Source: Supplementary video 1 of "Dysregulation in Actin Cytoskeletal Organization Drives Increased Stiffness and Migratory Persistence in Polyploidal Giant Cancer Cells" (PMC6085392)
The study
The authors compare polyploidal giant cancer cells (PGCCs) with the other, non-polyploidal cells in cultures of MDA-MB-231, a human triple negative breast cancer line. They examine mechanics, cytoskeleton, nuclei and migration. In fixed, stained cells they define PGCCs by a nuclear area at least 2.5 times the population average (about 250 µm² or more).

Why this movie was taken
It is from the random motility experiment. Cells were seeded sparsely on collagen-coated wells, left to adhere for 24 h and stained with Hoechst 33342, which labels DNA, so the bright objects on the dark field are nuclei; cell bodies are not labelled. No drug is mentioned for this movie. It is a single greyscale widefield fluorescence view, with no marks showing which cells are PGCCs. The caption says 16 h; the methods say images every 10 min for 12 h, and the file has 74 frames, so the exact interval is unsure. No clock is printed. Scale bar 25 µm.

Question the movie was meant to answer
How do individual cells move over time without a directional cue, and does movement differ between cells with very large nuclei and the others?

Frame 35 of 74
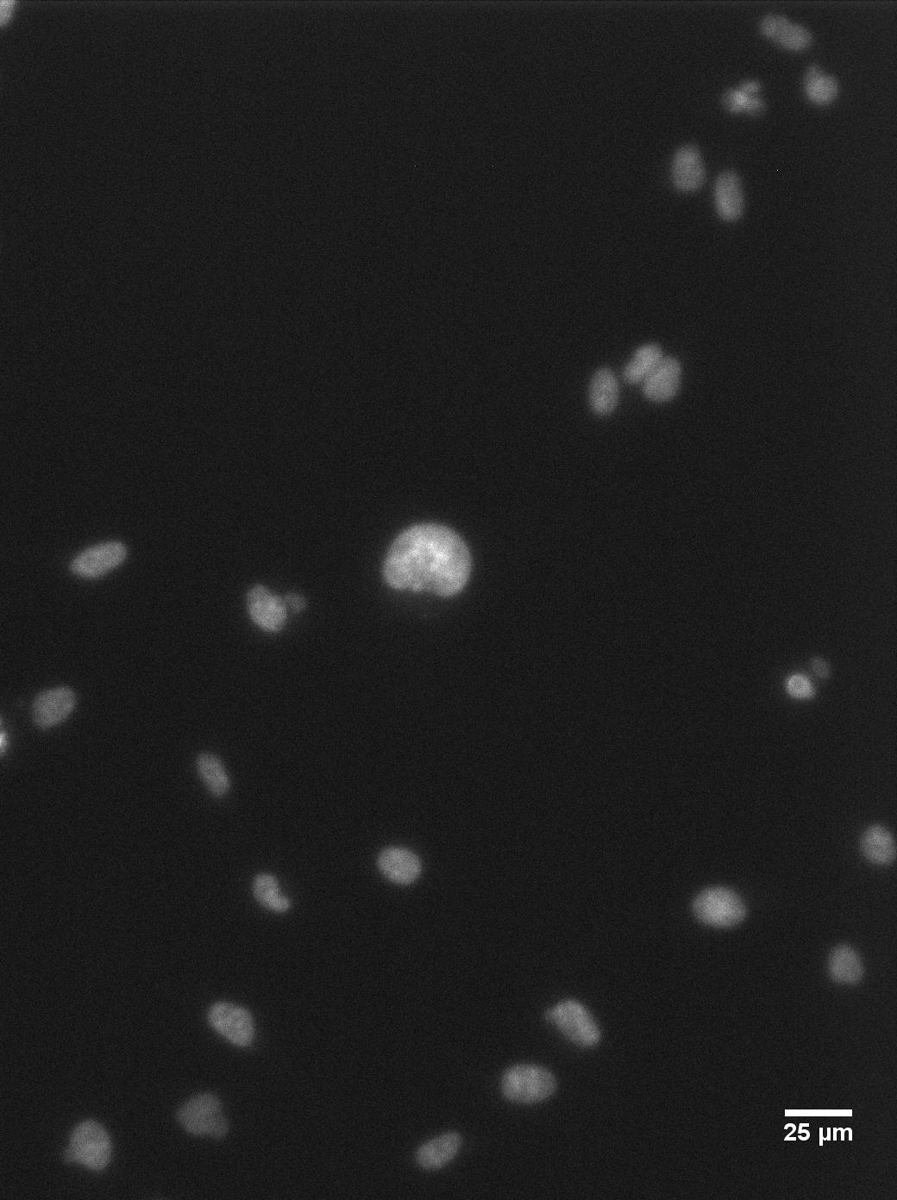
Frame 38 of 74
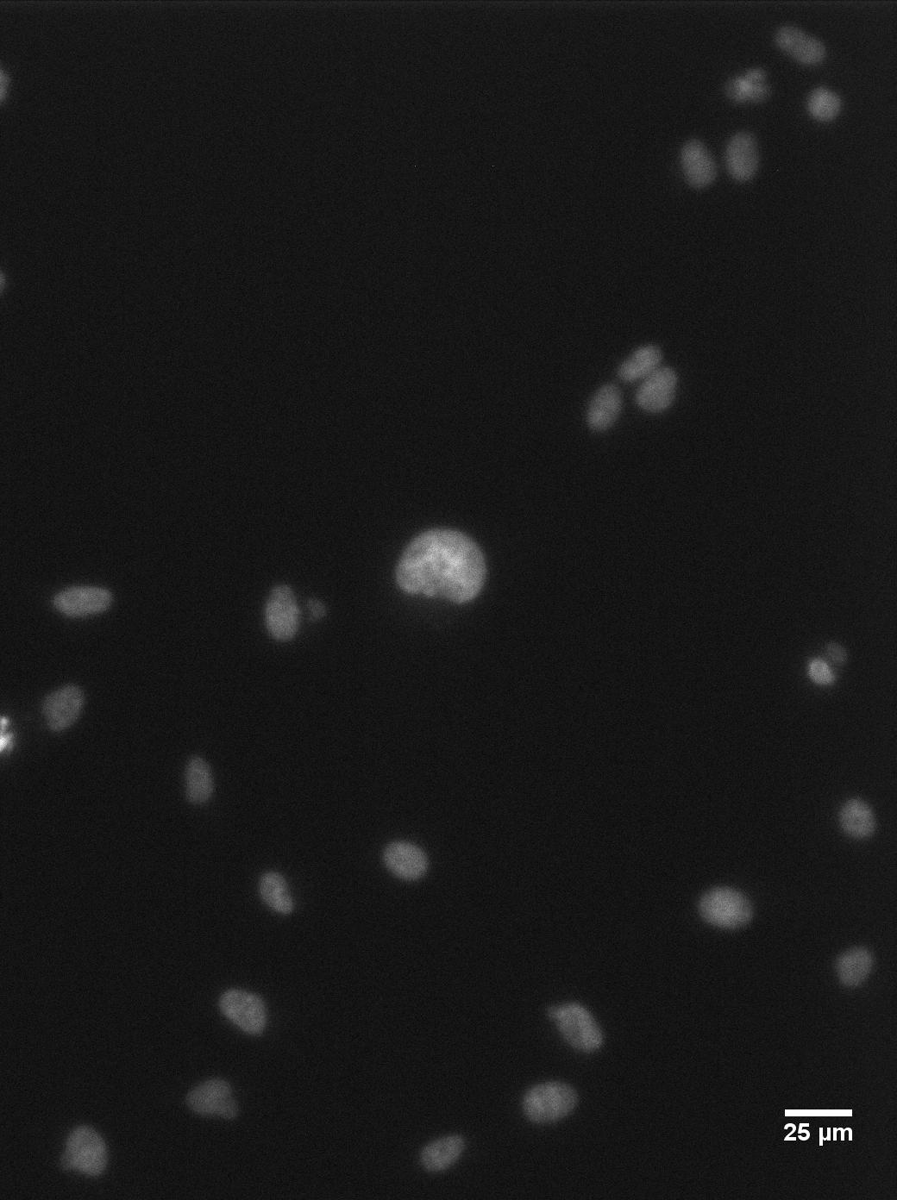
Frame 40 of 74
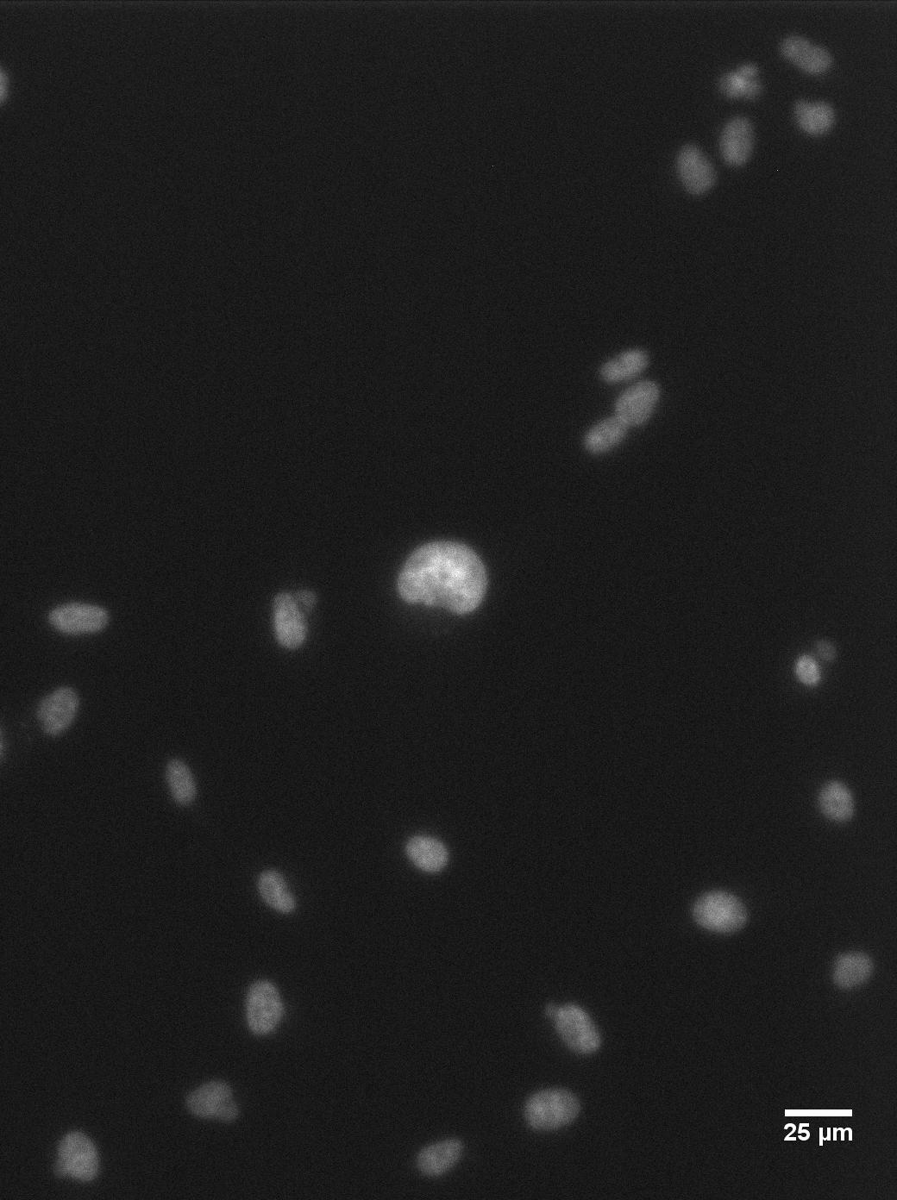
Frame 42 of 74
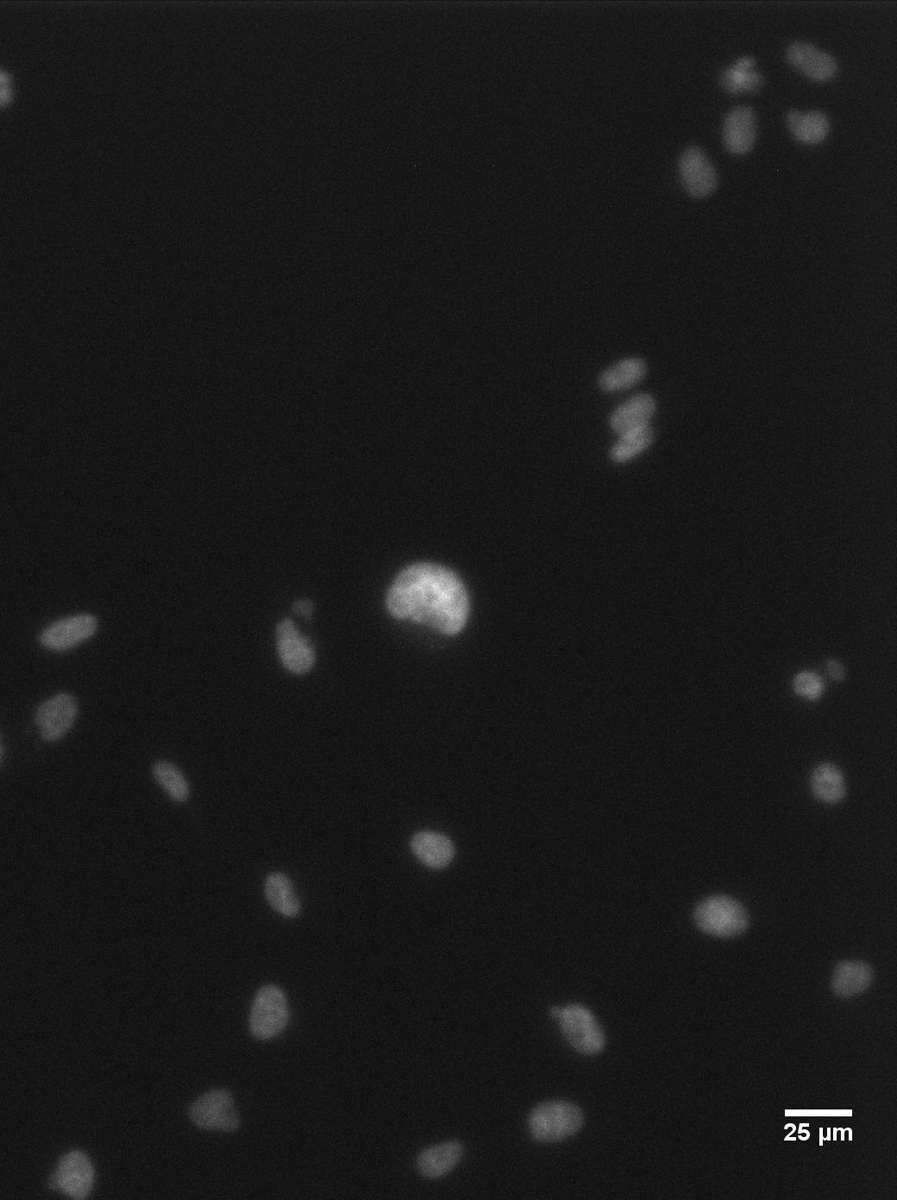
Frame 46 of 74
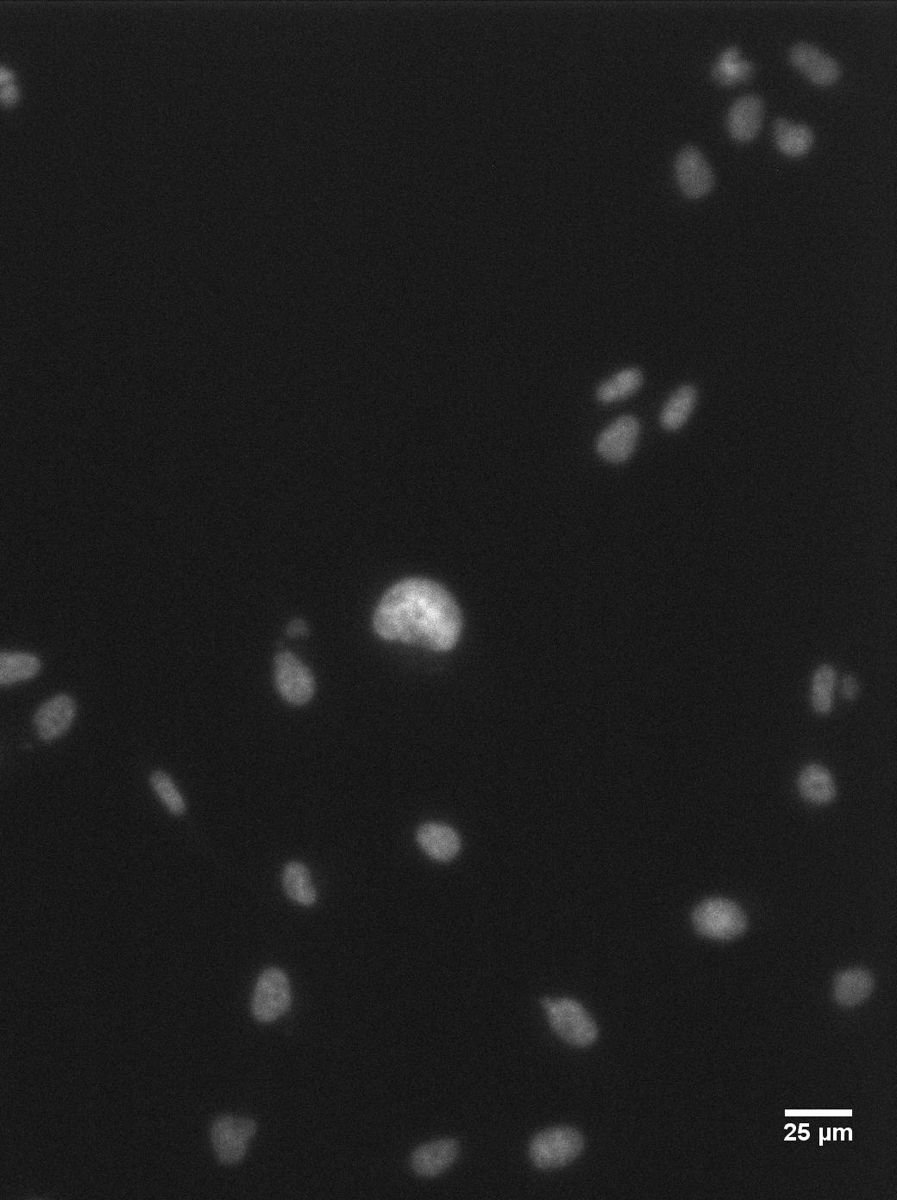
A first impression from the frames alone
The giant cell and its left neighbour travel as a pair with a nearly fixed offset. Seen: before about frame 30 these two nuclei move independently. The neighbour starts almost directly below the giant, roughly 80 µm away by eye, and swings to its lower left. It then heads up, while the giant creeps right and down. From about frame 40 both go downward. By eye each covers about 60 µm, and the offset stays close to 50 µm in nearly the same direction through about frame 69. Both also slow together around frames 55-61. Stage drift cannot explain this, because the bright nucleus at lower right hardly moves and the upper-right group goes upward. Inference: the giant cell's most persistent run may not be a solitary cell's behaviour. The two unseen cell bodies could be adherent, one could follow the other, or both nuclei could even sit in one very large cytoplasm. If so, the 'random motility' of this giant cell is not an independent sample. A regional bias is also possible, since the pale cell at the left edge moves down too.

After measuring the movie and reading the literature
Giant cell and neighbour drift together, perhaps by chance
In the second half of this movie the one giant cancer cell and one ordinary cell move about 55 micrometres the same way, about 50 micrometres apart, but the giant matched a cell 230 micrometres away as closely in direction and was already moving straight before the pair formed, so a link between the two is not shown.

The test that would settle this, a label showing whether the two cells touch, cannot be run: only nuclei are visible, and there is one giant cell in one movie. The test of whether the neighbour makes the giant persistent could be run, and came out against it.

The co-travel itself is real. In frames 1-30 the giant goes almost nowhere (net 11 µm) while the neighbour swings 45 µm around it, 57-83 µm away. In frames 40-74 both travel about 55 µm down the field, 52 ± 3 µm apart, after the common movement of the other cells is removed. Among pairs closer than 75 µm, 0 of 34 others match their step correlation of 0.63. Their speeds also rise and fall alike, above all 209 other pairs (0.76), and 0 of 210 other moving pairs keep their offset as well over 35 frames.

A fairer comparison weakens the case for a link. When every pair may use its own best stretch, 3 of 265 others match or beat the correlation, two of them about 200 µm apart. Over 25 frames the giant matches a cell 232 µm away slightly better (0.80 against 0.77) and with as steady an offset. Contact cannot explain that. The correlation is the same at all lags and disappears when slow trends are removed over frames 40-74.

Timing also speaks against it. The giant was already moving straight (0.67-0.91) during frames 19-39, while its steps were opposed to the neighbour's. Most cells straightened later in the movie, 10 of 12 that could be followed throughout. In ordinary cells, having a near neighbour did not predict straighter paths (82 windows), and cells 30-45 µm apart were hardly correlated (0.06, n = 29).

I therefore favour two persistent runs that happened to coincide, perhaps with a weak common bias (0.55). Loose contact remains possible (0.35): by the paper's own size fits, the two cells' radii add to about 60 µm, and the matching speed course is not explained by direction alone. That is inference, and in the three frames (27-29) when they were first this close they moved oppositely.

The authors already describe small cells seemingly attached to giants during migration (S5 legend; the S5 image would not open). All seven main figures were viewed; only Fig. 4 concerns this assay, and it pools cells. The nearest paper, PMC8491951, shows ordinary doublets of this line staying together and mostly rotating. What remains new is a single measured episode, which does not challenge the published persistence.

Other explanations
1. Loose coupling of two touching cells, about 0.35. For: shared speed course and steady spacing. The paper's area fits give radii near 41 and 20 µm, sum about 60 µm, against 50 µm spacing; inferred, R = 0.58 for giants. The authors describe small cells seemingly attached to giants. Against: at 57-60 µm in frames 27-29 the two moved oppositely (3 steps), and through 19-39, at about 61-65 µm, they were anticorrelated (-0.33 to -0.42) while G already ran straight. Ordinary pairs 30-45 µm apart average only 0.06 (n = 29) and 15-30 µm only 0.15 (n = 20), so closeness alone seldom couples cells here.

2. N makes G persistent: came out against. G's straightness was already 0.67-0.91 in 15-frame windows covering frames 19-39, before the pair moved together (0.95 later). In ordinary cells straightness does not depend on nearest-neighbour distance (82 windows, Spearman -0.13, p = 0.23). About 0.03.

3. Both nuclei in one cytoplasm, about 0.03. Against: early separation up to 83 µm and independent motion. The faint haze by G points away from N and cannot outline a cell.

4. Leader-follower, about 0.04: no lag peak.

5. Stage drift or segmentation: rejected as full cause; co-travel survives subtraction of the median. Strong regional flow: cells 10, 11 and 12 correlate with G only 0.24, -0.26 and -0.01, so only a weak bias is possible; it is counted under the best explanation.

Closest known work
PMC8491951 (opened), nearest: sparse MDA-MB-231 doublets stay together and mostly rotate; velocity correlation reaches about 30 µm in confluent culture; co-moving became more frequent with self-propulsion in simulations. Same: close cells of this line need not move independently. Differs: ordinary partners, visible cell bodies, rotation rather than a straight run.

PMC6085392 (source; opened): small cells seemingly attached to giants, qualitative; no trajectories.

PMC5862898 (opened): sparse mouse 4T1 cells in loose clusters joined by visible tethers; no giants.

PMC10338627 (opened): giant (PACC) cells move more directly; retrieved passages do not mention touching neighbours.

PMC13455339 (opened by keyword): giants' persistence attributed to vimentin and autophagy; no pair analysis seen.

What is left as new: one measured co-travelling episode of a giant and an ordinary nucleus, with no demonstrated link.

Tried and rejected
My first reading, that pairing raised the giant's straightness from 0.32 to 0.82, is withdrawn: straightness rose before the pairing, and in 10 of 12 fully tracked cells. My first test used fixed windows that favoured this pair; letting each pair use its best window brought in distant matches. Also tried: lag search, flat; detrending, weak or absent; circular shifts, where the raw and demeaned match exceeded all shifts but the linearly detrended 40-74 match did not; haze averaging, no bridge seen; closeness against straightness and correlation in ordinary cells, little or no effect. Automatic linking broke the two tracks, so both were re-tracked. Six literature searches found no giant-ordinary pair tracked as co-moving. PMC7604433 opened as an unrelated article; the 2020 vimentin paper was not read.

